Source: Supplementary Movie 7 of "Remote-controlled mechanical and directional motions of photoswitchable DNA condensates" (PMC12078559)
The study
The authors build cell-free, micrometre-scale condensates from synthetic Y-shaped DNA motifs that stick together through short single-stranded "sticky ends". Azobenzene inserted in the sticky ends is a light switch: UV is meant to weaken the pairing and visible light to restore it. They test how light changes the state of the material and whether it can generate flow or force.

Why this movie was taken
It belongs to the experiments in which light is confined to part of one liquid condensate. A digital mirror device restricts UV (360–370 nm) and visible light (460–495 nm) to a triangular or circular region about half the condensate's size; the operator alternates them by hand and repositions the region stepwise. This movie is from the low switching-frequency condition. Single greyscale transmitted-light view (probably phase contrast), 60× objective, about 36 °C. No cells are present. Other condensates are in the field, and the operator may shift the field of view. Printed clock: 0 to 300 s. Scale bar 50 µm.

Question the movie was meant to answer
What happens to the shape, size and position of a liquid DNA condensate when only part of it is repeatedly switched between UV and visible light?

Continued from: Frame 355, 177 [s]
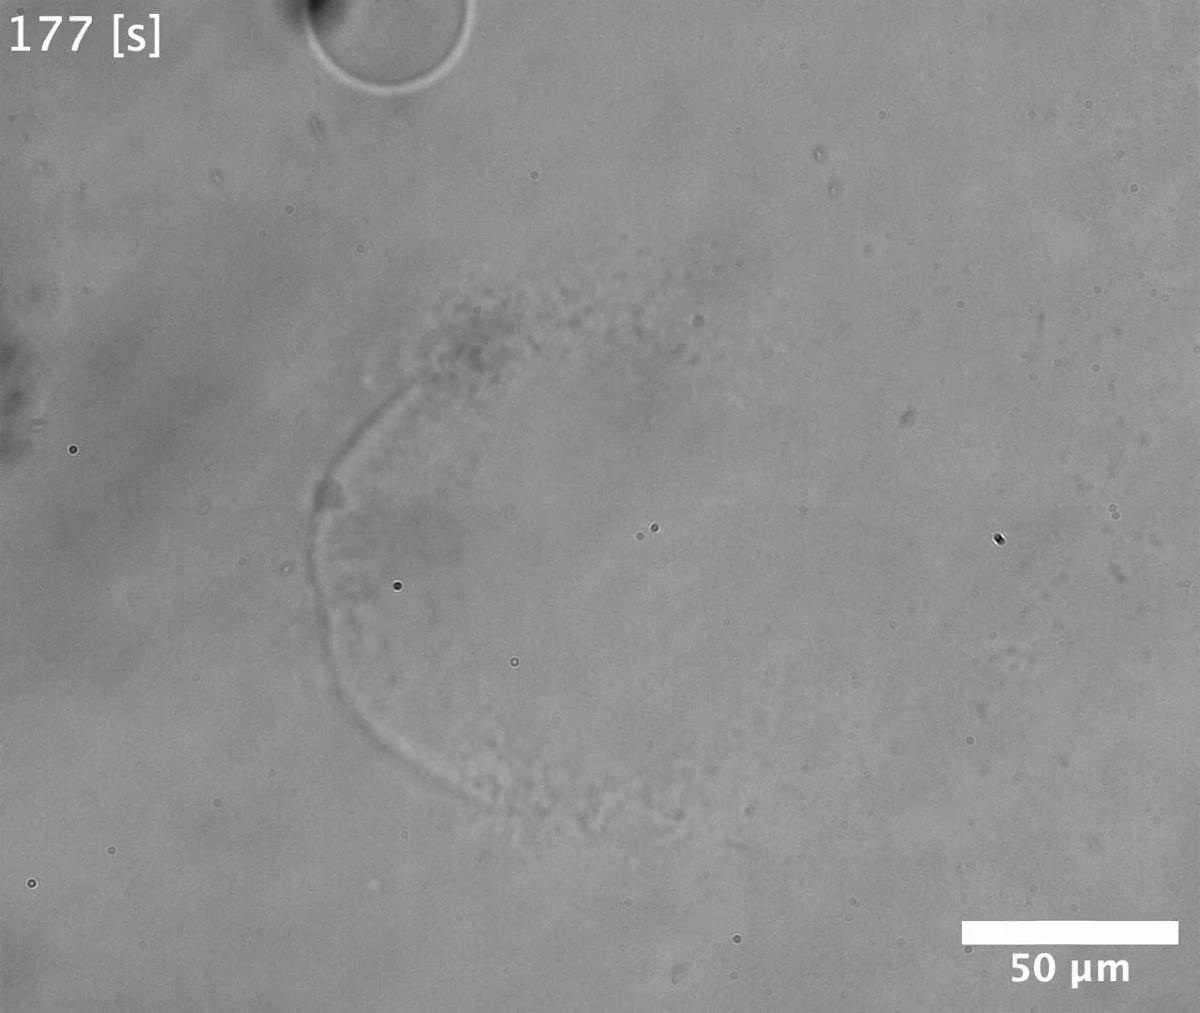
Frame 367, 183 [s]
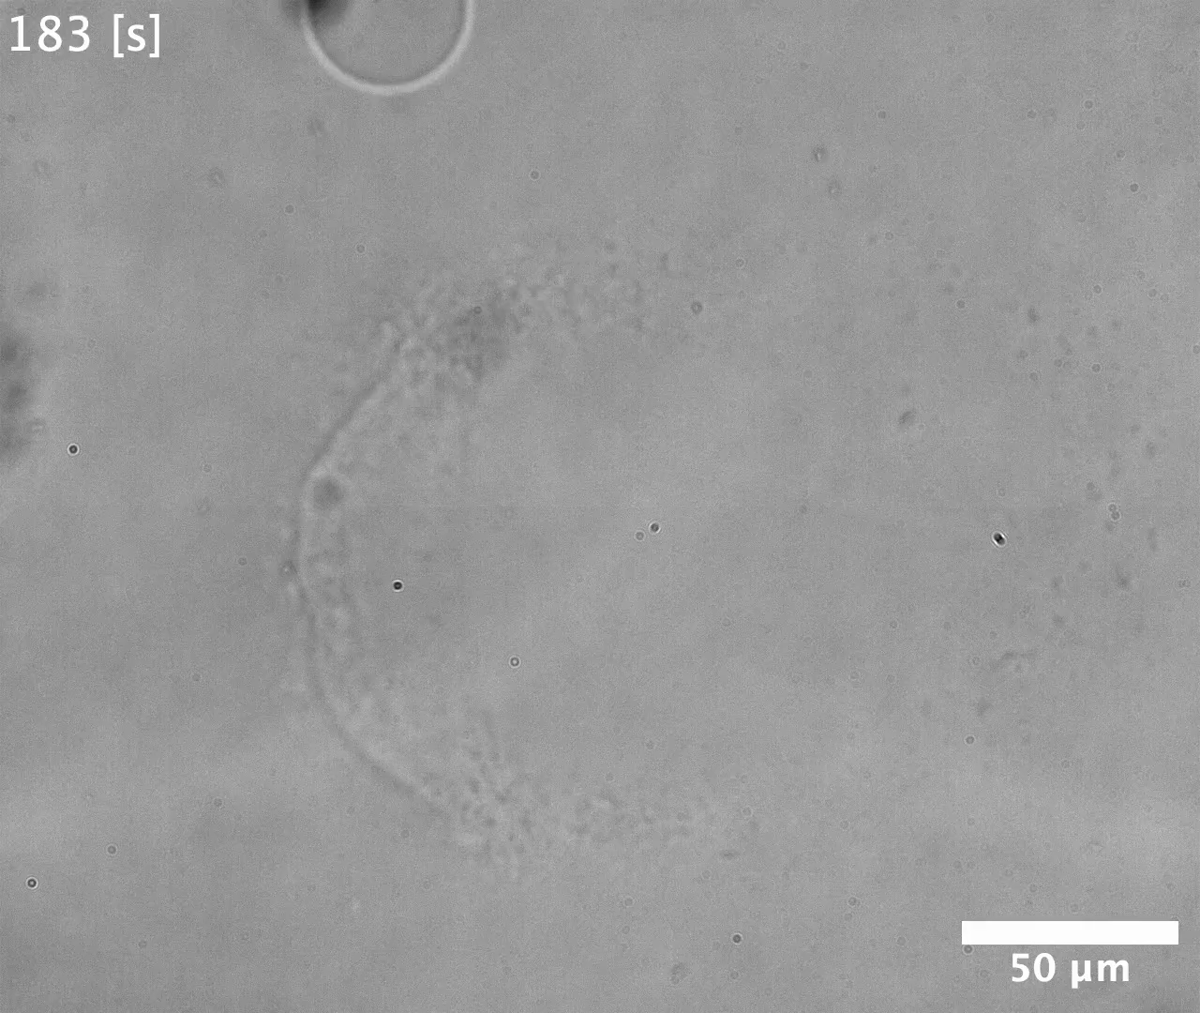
The fourth push was dying away but now picks up slightly: the far edge of the DNA remainder gains about 4 µm with no recoil. A flash at 178–179 s, centred about 85 µm from that edge, brings no jump, but the pace rises from about 0.4 to 0.7–0.9 µm/s. It was probably more UV landing mostly on already unpaired motifs, too far from the thin bonded crescent to loosen much network, yet enough to add a little drive.

The rim keeps weakening. Its lower end gives way to grains over roughly 14 µm, the sharp contour fades, and small domains stud both its sides. The boundary seems to be breaking into domains rather than only moving, perhaps as the layer thins. A particle above the lit centre drifts about 3 µm outward, which still fits swelling or Marangoni flow, while the neighbouring condensate stays put.

The brief blackout at 182 s is probably a filter change, because the background returns at the level seen before earlier visible doses; no visible flash has come yet. The domain bands above and below persist, but no clear re-bonding or contraction is visible.

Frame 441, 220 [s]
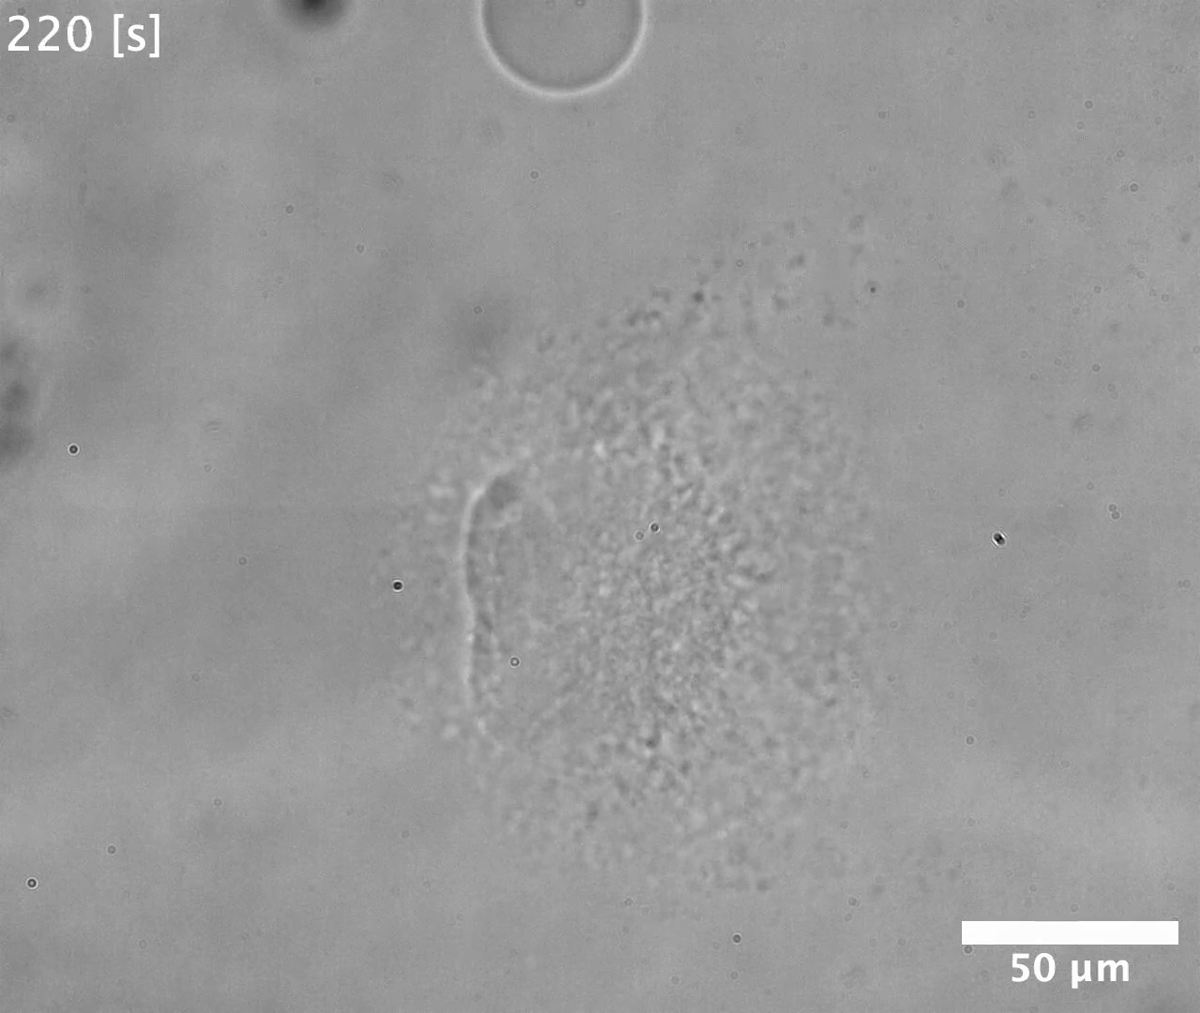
The DNA remainder makes one last advance, then visible light probably re-pairs what is left as a field of small domains instead of one droplet. Measured against the neighbouring condensate, because the view shifts about 40 µm by 196 s, the far edge gains 8–10 µm by 199 s, its rim fading and breaking while domains line its outside. No light flash is seen between 183 and 199 s, so this advance is an after-effect of the earlier UV doses. A curved inner line near each end may be a faint interface forming at the limit of the lit region.

A flash fills the field at 200–201 s, and by 202 s the edge has recoiled about 7 µm and grains are present; by 208 s they fill an area about 110 by 120 µm, again pairing contraction with re-bonding. Net gain is only 2–3 µm. Grains also lie up to 15 µm beyond the rim, so DNA has leaked past it or been left behind by the recoil.

From 208 to 220 s domains coarsen slightly but the rim, now about 60 µm long, hardly moves. Its upper end curls around the unmoving dark body, suggesting pinning. Such a thin, broken remainder probably has little cohesive network left to push.

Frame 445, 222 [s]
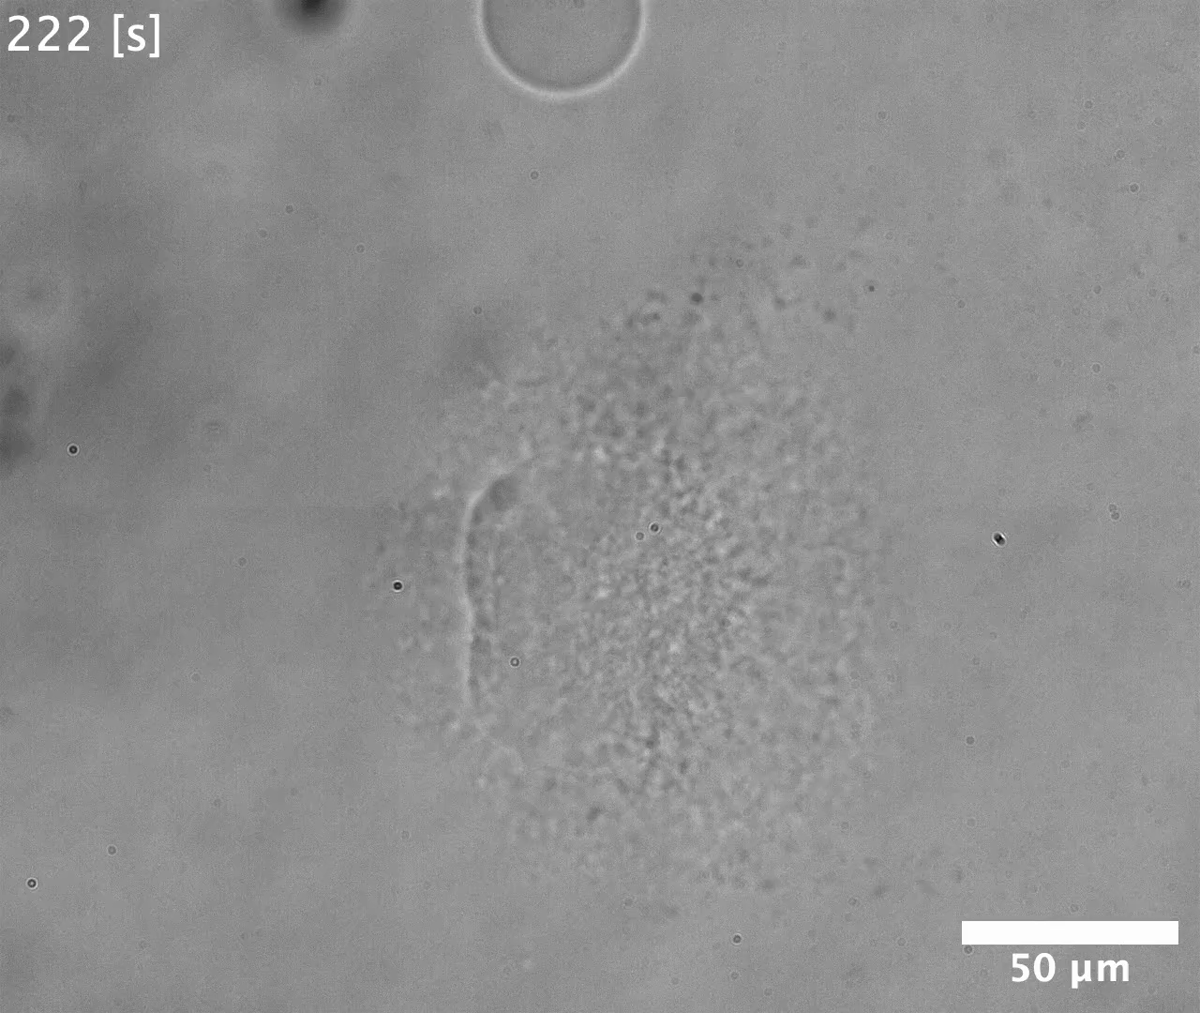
The DNA barely changes over these 2 s: the re-bonded domains persist, and the rim of the remainder stays in place to within about 1 µm, as does the neighbouring condensate. With no advance, recoil or loss of grains, there is no sign yet of a new round of sticky-end unpairing. The earlier UV pushes erased domains within about 3 s, so the mesh has probably not yet had an effective dose.

What remains of the dense droplet looks like a sliver roughly 60 µm long and perhaps 7 µm wide, with a beaded inner border. It still has not rounded up, which fits pinning or continuity with the surrounding mesh, although 2 s is too short to test for slow relaxation.

The field goes partly black at 221 s, probably as the filter is changed. The background then returns dimmer, as it was before each earlier round of dissolution, so the light path is probably set for UV with no dose delivered yet.

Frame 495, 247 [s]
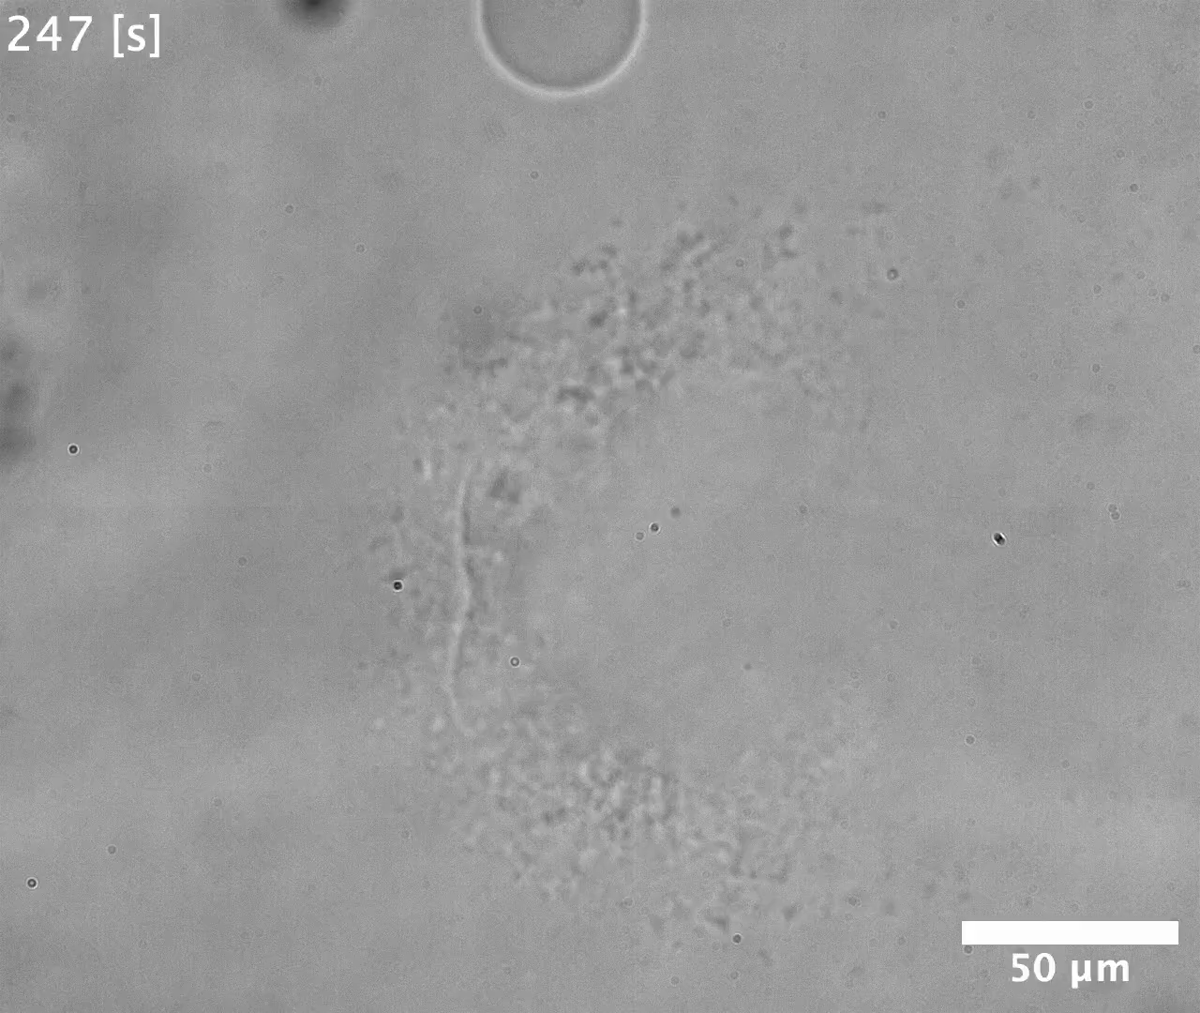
The DNA undergoes a fifth dissolution, probably UV, but too little cohesive network now remains for it to push far. Until 230 s re-bonding continues: a faint rim grows from the lower end of the sliver and curves back into the mesh, as if a boundary were starting to close. A flash at 230–232 s, centred about 40 µm from the far edge, is followed by 234 s by loss of this new rim and of domains across about 50 µm. A weaker second dose at 240–241 s, centred about 70 µm from that edge, is followed by loss of the domains on the open side, and the cleared zone reaches about 80 µm.

The far edge advances only 1–3 µm, and the sliver thins to a faint line. Its upper end uncurls from the dark body, so any pinning there was reversible.

A cluster of surviving domains above the lit zone travels roughly 8–9 µm outward between 234 and 247 s, supporting expansion from the lit centre, though Marangoni flow is not excluded. The push now displaces loose domains more than the remainder. The neighbouring condensate moves less than 1 µm.

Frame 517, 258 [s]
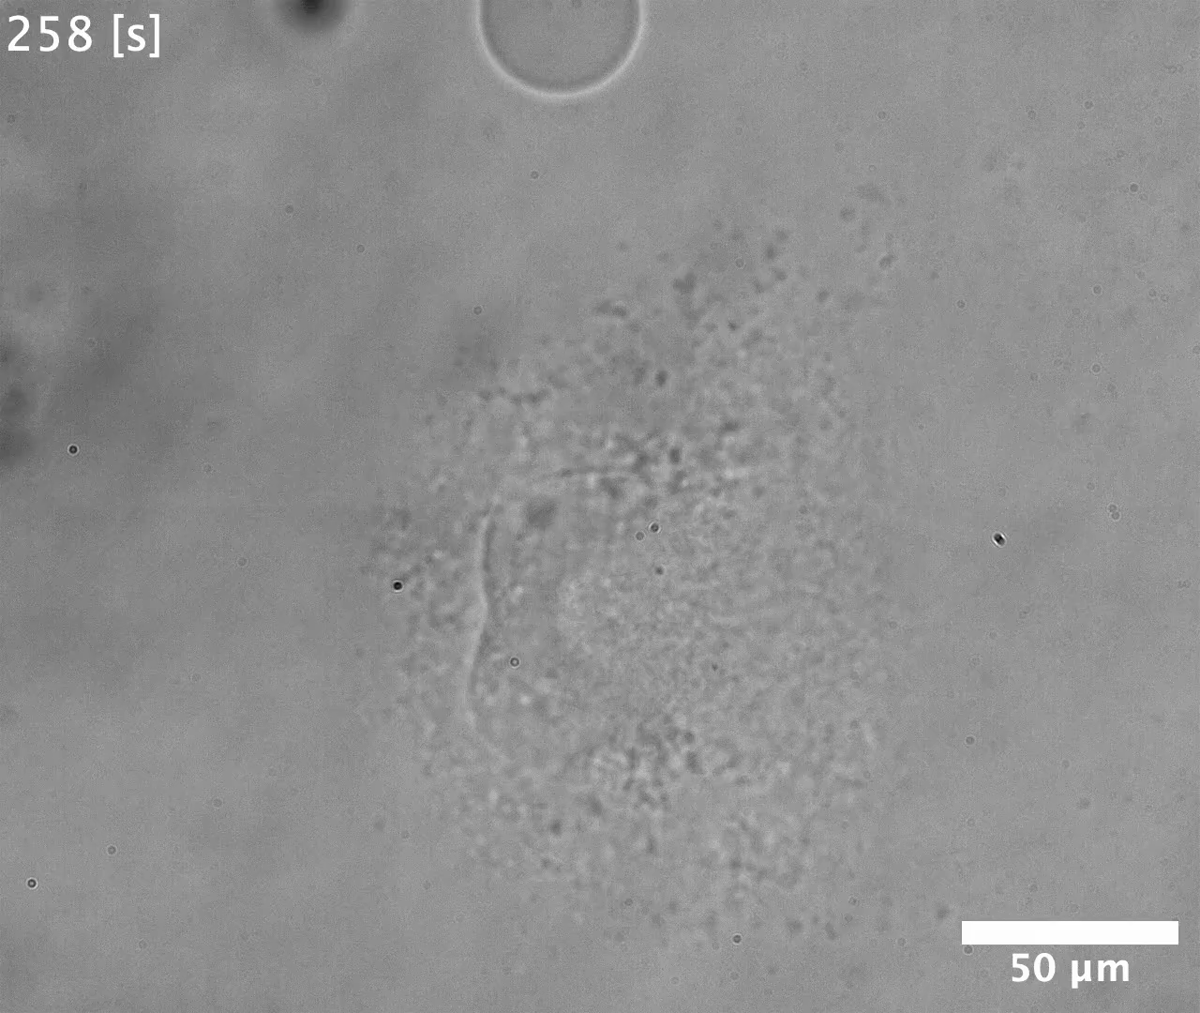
The dispersed DNA re-condenses and pulls inward, so the fifth cycle ends with the remainder losing ground. After a strong flash at 248–249 s, probably visible light, fine grains fill most of the cleared zone by 250 s, as expected if sticky ends re-pair in many places at once. The sliver recoils about 4 µm by then and about 5 µm by 255 s, staying nearly still afterward and more than cancelling its last 1–3 µm advance.

Domains above the lit zone draw inward by roughly 20 µm and those below by about 8 µm. A particle near the lit centre, above its middle, moves downward by about 14 µm and is still moving at 258 s. This converging flow reverses the earlier outward drift, supporting contraction of a re-bonding network, although restored surface tension may help.

The sliver brightens, and faint lines extend from both ends toward the lit side, perhaps a boundary starting to close. A smoother band about 15–20 µm wide separates it from the new grains; it may be less completely dissolved DNA. The neighbouring condensate moves less than 1 µm.

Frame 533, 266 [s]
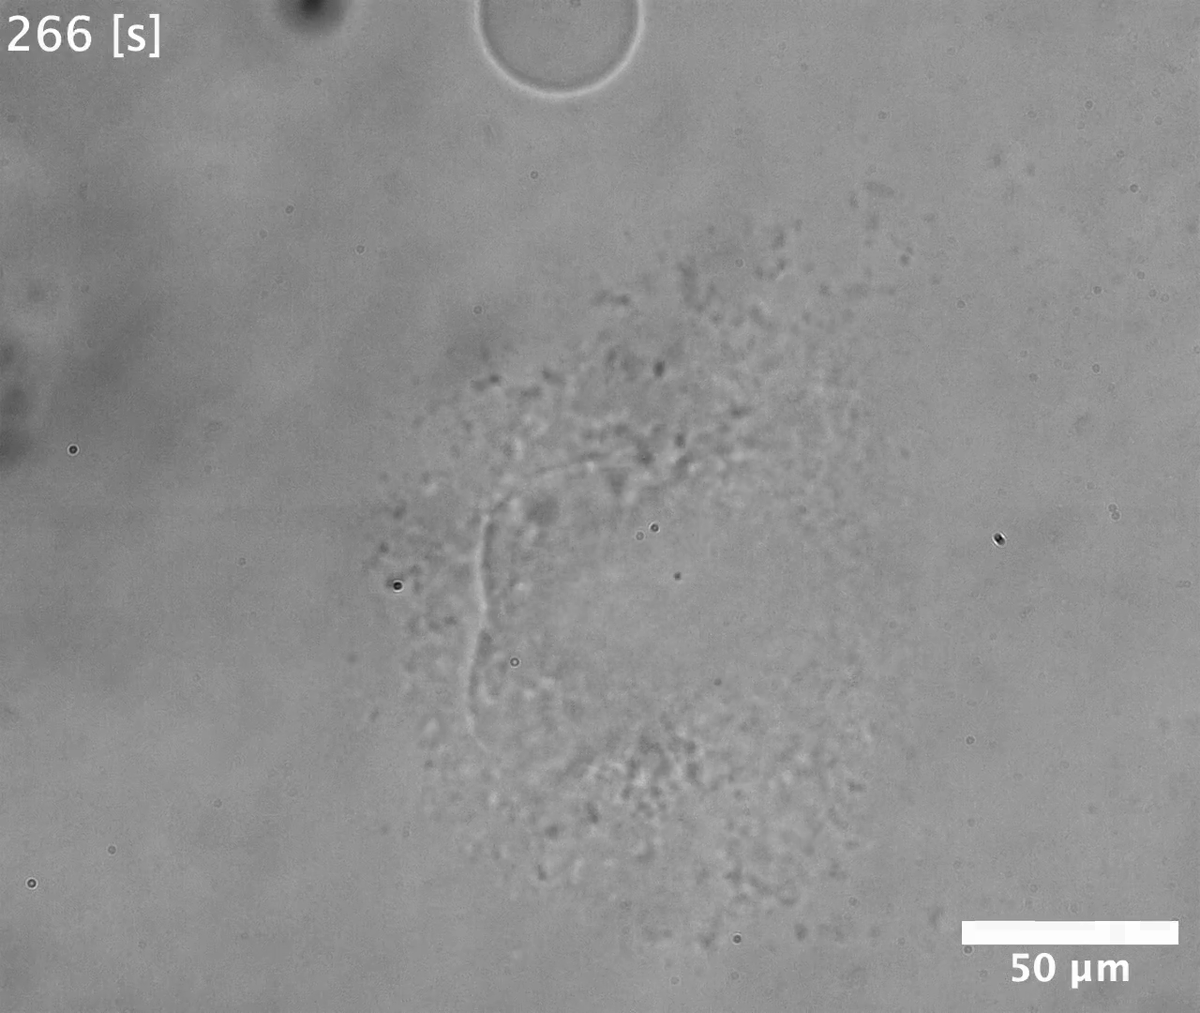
The DNA finishes its visible-light contraction, then enters a sixth dissolution, probably under UV, that drives outward flow without noticeably moving the remainder. Until 262 s the inward drift continues but nearly stalls, with domains above the lit zone gaining only about 1–2 µm. A patch brightens at the centre by 262 s. Central grains fade by 264 s and vanish across about 50 µm by 266 s, as expected if sticky ends unpair locally.

Domains above reverse at once, travelling roughly 4–6 µm outward in 4 s. One particle in the cleared zone moves about 5 µm toward its open side, and another about 4 µm toward its lower open side. This divergence supports expansion from the lit centre, though Marangoni flow remains possible.

The sliver shifts no more than about 1 µm. It lies beyond the cleared zone, behind surviving domains, so push probably escapes through the weaker open side. A faint boundary now almost links its upper end to the mesh, so partial closure survives there.

